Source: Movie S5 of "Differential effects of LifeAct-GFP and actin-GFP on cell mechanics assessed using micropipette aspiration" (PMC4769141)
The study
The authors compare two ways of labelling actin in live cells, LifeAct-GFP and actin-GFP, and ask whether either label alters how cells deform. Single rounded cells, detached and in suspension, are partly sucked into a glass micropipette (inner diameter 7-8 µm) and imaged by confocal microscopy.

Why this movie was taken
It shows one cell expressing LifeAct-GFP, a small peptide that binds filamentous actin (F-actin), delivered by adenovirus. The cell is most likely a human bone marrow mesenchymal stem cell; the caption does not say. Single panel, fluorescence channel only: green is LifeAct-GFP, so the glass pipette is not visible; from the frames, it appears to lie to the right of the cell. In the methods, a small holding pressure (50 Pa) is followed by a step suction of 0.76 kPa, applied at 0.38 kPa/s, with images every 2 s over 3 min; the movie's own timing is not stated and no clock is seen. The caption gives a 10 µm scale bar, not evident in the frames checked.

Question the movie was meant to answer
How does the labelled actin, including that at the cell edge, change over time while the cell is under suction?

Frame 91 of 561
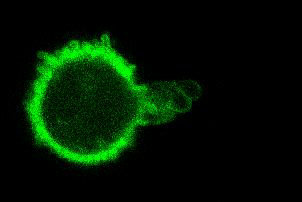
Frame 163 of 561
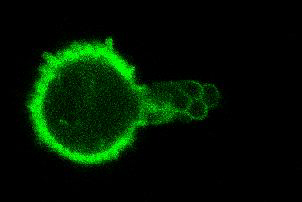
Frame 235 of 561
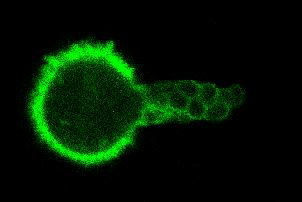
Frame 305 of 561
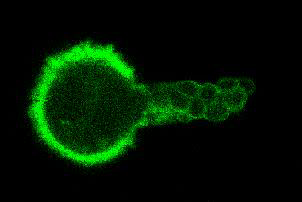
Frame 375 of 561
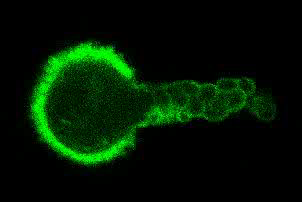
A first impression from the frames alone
Old bleb rims persist as foam-like actin partitions instead of retracting or dissolving. Seen: weak LifeAct rims remain as arcs behind the tip after newer lobes have overtaken them, and the lobes do not visibly shrink back. Established: free blebs usually rebuild cortex, retract, and lose the old cortex left at their base. Inference: suction holds the lobes inflated, and the arcs are either shed cortical shells inside one shared cytoplasm or true walls where neighbouring blebs' membranes touch. These give different mechanics: a porous actin foam or a cluster of semi-separate compartments. The persistence of cortex with no membrane load would be unusual.

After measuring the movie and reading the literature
Old bleb actin rims linger behind newer blebs
In three of three LifeAct-labelled cells sucked into a pipette, the thin actin rim of an older membrane bubble stayed visible inside the growing tongue for about a minute or more after newer bubbles overtook it; whether it is a bare actin sheet or a wall between touching membranes was not directly tested.

The decisive tests, a membrane marker, photobleaching, photoactivation, a z-stack or release of suction, cannot be done on these movies. What follows separates what is seen from what is inferred.

Seen. A cell pulled into a pipette forms a tongue by repeated blebbing. Lobes appear faint, gain an actin rim and are overtaken. The overtaken rims remain. In Movie S5, 5 of 5 arcs followed stay visible for about 30-44 images, or 60-90 s at the 2 s interval of the Methods, while the tip advances from 149 to 282 px and the arcs move by only 1-6 px. The arcs were chosen by eye. Persistence occurs in 3 of 3 LifeAct cells. It is not permanent: rear lumens in S5 shrink or lose closure and are packed into a bright band, and the original cortices in S3 and S4 fade or merge.

Inferred. The two proposals were bare cortex in shared cytoplasm, or walls of touching membranes. Evidence for bare cortex comes mainly from two cells. In S4, bleb 2 appears broadly across the rim of bleb 1, and late on the covered arc measures 57 when the two free rims measure 69 and 66, not their sum. In S3, the buried cap moves back about 11 px and brightens from 69 to 133; the space ahead keeps a signal of 27-36, near the cell interior, and the tongue outline does not follow.

Other measurements point the other way. In S5, arcs L4 and L6 brighten after being covered, L4 to nearly the sum of nearby free edges. In S3, a second line separates from the retracting cap, as two layers would, and the space ahead dims from 42 to 27 and may include out-of-focus light. I therefore favour bare cortex at about 60%, double walls at 25% and projection at 10%. Retraction with brightening is clear in only 1 of 3 cells; in S4 the covered arc moves back but dims. Myosin contraction, slow disassembly and LifeAct stabilisation are untested.

The source paper reports repeated detachment and new cortex formation, and Fig. 2A shows an unmarked internal contour, but the passages read do not discuss old cortices. The nearest paper opened, PMC5532237, describes shed cortex as a degrading F-actin scar in Dictyostelium. What is left as new is the simultaneous, minute-long presence of several old cortices in an aspirated human cell, a modest extension of a known process.

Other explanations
Double walls where neighbouring bleb membranes touch: 25%. For: three-way junctions, outer grooves, L4 and L6 brightening after covering in S5, two separating lines in S3. Against: S4 late brightness, broad birth in S4, filled space and unmoved outline in S3.
Projection of lobes above or below focus as the whole account: 10%. Against: arcs start as free in-plane edges and hold position; S4 covered and free profiles are similarly sharp (~6.5 vs ~5.5 px, read). It probably adds haze (L5, tip lobes). No z-stack to exclude it.
Noise, bleaching, duplication or compression: <5%; three cells, stable intensity.
LifeAct stabilising old actin or loosening linkers: a possible contributor, not exclusive; unlabelled cells also multi-bleb but their old cortices are not visible.

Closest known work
Nearest: PMC5532237 (opened, passages). Dictyostelium blebs leave the old cortex as an F-actin scar, degraded while new cortex forms; cytosol flows through porous cortex. Same: cortex left at its former position. Left as new here: several generations visible at once for ~60-90 s in an aspirated human cell under load, and (1 of 3 cells) a buried cap that brightens while moving back.
PMC4255193 (opened, passages): same lab and assay; new bleb assumed to nucleate from the old bleb's surface; remodelling in multi-blebbing called difficult to visualise.
PMC4769095 (opened, passages): aspirated chondrocytes, initial and new cortex marked, leading-edge recovery and retraction.
PMC3439462 (opened, passages): in some aspirated chondrocytes the cortex stays intact behind an advancing bleb.
PMC12699424 (opened, abstract only): old cortex described as completely degraded.
PMC4632591 (not opened, abstract): retraction by reformed cortex.

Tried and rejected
Measurements against the reading: L4 and L6 brighten after covering in S5; second line separates from the S3 cap; S3 space-ahead signal dips 42 -> 27; S4's covered arc moves back (col ~216 -> 205) but dims 71 -> 58, and its bleb 2 free rim also moves back, so that tongue shortens as a whole; S5 L2 and L4 do not brighten as they age, and L1 and L3 brighten late only where the compaction band reaches them; so retraction with brightening is 1 of 3 cells. Original cortices in S3 and S4 fade.
Not usable: brightfield S2 (textured, dark spot in pipette); lumen-to-lumen differences (out-of-focus light); ray areas only as trends; closure values before a lobe exists; the S3 'below cap' region, which contains the cap. Literature search covered titles and abstracts of the open subset only.

